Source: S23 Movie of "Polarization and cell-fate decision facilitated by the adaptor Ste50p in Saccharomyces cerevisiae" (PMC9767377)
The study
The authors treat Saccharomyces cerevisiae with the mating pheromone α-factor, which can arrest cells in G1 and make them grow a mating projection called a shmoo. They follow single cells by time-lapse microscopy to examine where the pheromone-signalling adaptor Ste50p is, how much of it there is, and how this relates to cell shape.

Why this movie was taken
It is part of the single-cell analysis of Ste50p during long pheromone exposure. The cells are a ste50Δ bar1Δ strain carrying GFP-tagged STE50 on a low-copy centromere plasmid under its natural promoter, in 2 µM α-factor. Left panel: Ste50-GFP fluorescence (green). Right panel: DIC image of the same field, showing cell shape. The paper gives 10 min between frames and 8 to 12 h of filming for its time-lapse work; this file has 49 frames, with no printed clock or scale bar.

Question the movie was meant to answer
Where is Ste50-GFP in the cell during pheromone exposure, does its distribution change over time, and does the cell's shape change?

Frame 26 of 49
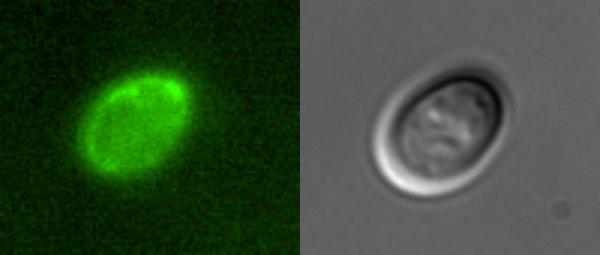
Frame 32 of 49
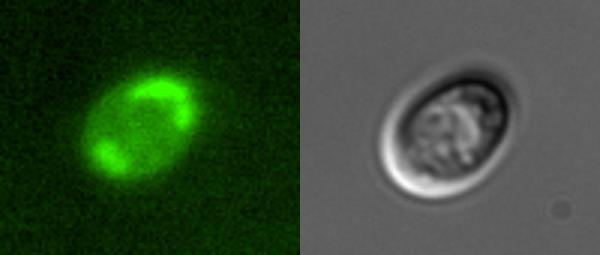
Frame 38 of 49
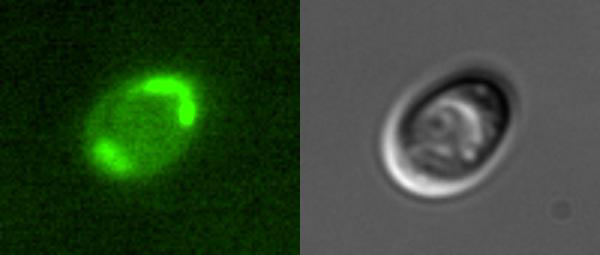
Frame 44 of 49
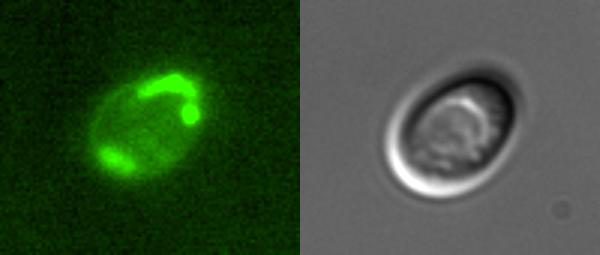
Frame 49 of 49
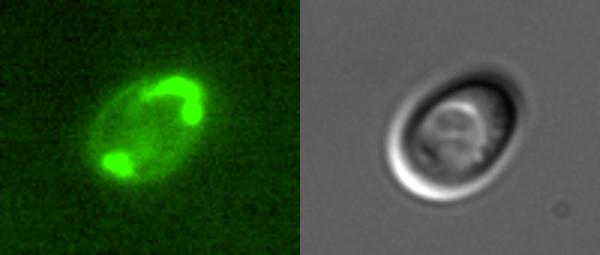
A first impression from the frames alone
The cell stops widening and its interior nearly freezes as Ste50 concentrates. Frames: through about frame 27 the granules take up a new arrangement in each image and the cell slowly widens; from about frame 32 the same curved edge, dark spot and bright granule recur almost unchanged, and size stays constant. Established: energy-starved, acidified yeast show a solid-like cytoplasm, stilled organelles and widespread protein assembly. Inference: this cell may have changed physiological state (dormancy, stress or failing viability), so the Ste50 pools may belong to that change rather than to mating polarity. Nothing here reports energy, pH or viability.

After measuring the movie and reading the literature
Yeast cell's interior stops as Ste50 pools settle
In one pheromone-treated yeast cell, published as an example of Ste50 patches settling into place, the visible interior nearly stopped rearranging and the cell stopped widening within about the same hour, so this movie alone cannot show that the patches settled as part of mating polarity.

What cannot be tested comes first: no file reports viability, pH, ATP, vacuole identity or motion faster than 10 min, and the event is one cell, with 0 full repeats in 5 other movies. The cause is inference.

What is seen is clear. A yeast cell normally presents a new arrangement of vacuoles and granules at each image. In S23, for pairs starting at frames 1-27, one aligned DIC interior poorly predicts the next (r 0.15-0.69). Between frames 28 and 33 the correlation climbs to 0.98 and stays at 0.91-0.98 until the last pair, 0.82; images five frames apart agree at 0.77-0.89. It survives other regions and filters, frames are not repeated, and a debris spot stays in focus. Widening stops near frames 28-30. 'Nearly freezes' is right at this sampling, but slow change continues.

Ste50-GFP gains cortical contrast from frames 25-26, and its profile becomes stable at frame 28. The larger pool is a crescent between a ring-like, vacuole-like edge and the cell cap; a second sits at the opposite pole. Pooling starts before full stilling and a weak bias to the final pattern existed earlier, so the freeze need not have made the pools.

Four of 6 other measured cells, including both in S24, cited by the authors beside S23, keep rearranging late. The S19 mother quiets partly as a large vacuole grows; its daughter correlates highly throughout. So a high value alone does not prove a state change, and vacuole enlargement remains a real rival.

The paper shows S23 in Fig 5E as GFP only and describes foci that stabilise; the 300 and 400 min panels fall during and after the stilling. It also says cells with no internal movement in DIC were rejected as dead from another analysis. That criterion puts the late part of this movie in question. It does not prove death: GFP is retained, and one pool keeps brightening.

The nearest opened papers show reduced mobility with a swollen vacuole in starved yeast and arrested organelles with protein assembly in energy-depleted yeast. I favour a state change in this cell, about 60%, dormant or moribund undecided; light, depletion or pheromone could be causes. The consequence is narrow: S23 alone is weak evidence that Ste50 patches stabilise as mating polarity. A viability dye, vacuole marker, fast DIC and washout would decide.

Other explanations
1. Vacuole fusion or enlargement alone: it displaces cytoplasm into crescents and leaves a quiet interior. About 20% as the whole explanation, and likely a contributor. For: the crescent fills the gap between a ring-like edge and the cap; S19 mother quiets partly while GFP is excluded from a large vacuole. Against: granules on and beside the ring also hold position in frames 33-38; brightening starts before the ring is evident. No vacuole marker.
2. Ordinary polarity stabilisation in an arrested, non-shmooing cell (the paper's reading), the quiet interior being incidental: about 15%. For: pooling and cap bias precede full stilling. Against: the whole interior quiets, both S24 cells do not, and two opposite pools persist to frame 49.
3. Artefact (repeated frames, gross defocus, display contrast): under 5%. A modest shift of optical plane is not excluded.
4. Fast but confined motion missed by 10-min sampling: not excluded, and compatible with reading 1 or 2; it would mean less rearrangement, not a solid interior.
Possible causes of a state change, all untested: 488-nm light (cumulative dose slows yeast growth; 50-mW laser; but four other cells from the same study keep moving, dose unstated); nutrient depletion under agarose; prolonged pheromone itself.

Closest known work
Nearest opened: PMC4811765 (passages): glucose starvation restricts macromolecule mobility and swells the vacuole. Same: stilling with a prominent vacuole. Differs: imposed starvation, tracked particles, about 15% volume loss, many cells; shmoos used only for a stiffness test.
PMC4850707 (passages): energy depletion or acidification arrests organelles and tracers with protein assembly. Same: stilling with protein concentration. Differs: imposed stress, about 7% volume loss at pH 5.5, no Ste50 and no pheromone arrest in the passages read.
PMC7718758 (passages): cumulative light dose reduces yeast growth; a possible cause, not the phenotype.
PMC9767377 (source): same cell, pool stabilisation described, stilling not, in what was read.
PMC6010521 (title and opening only): a pheromone-derived peptide kills arrested yeast; different agent.
Left as new: only the coincidence, in one published cell, of interior stilling, end of widening and Ste50 pool stabilisation.

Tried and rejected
Repeated or spliced frames: rejected, noise uncorrelated. Gross focus loss: rejected by debris contrast. Resolution difference between movies: rejected by the downsampled control. Cell shrinkage as in starvation: looked for, not resolved. Whole-cell GFP lag-1 correlation: insensitive (0.90-0.99 throughout), replaced by the cortical profile, which is itself partly helped by rising pool contrast. S19 as a clean repeat: rejected, because a smooth vacuole raises r without granules to test. Script failures: a check, and the last block of a check, redone in checks. Not testable here: viability, pH, ATP, fast motion, washout recovery.

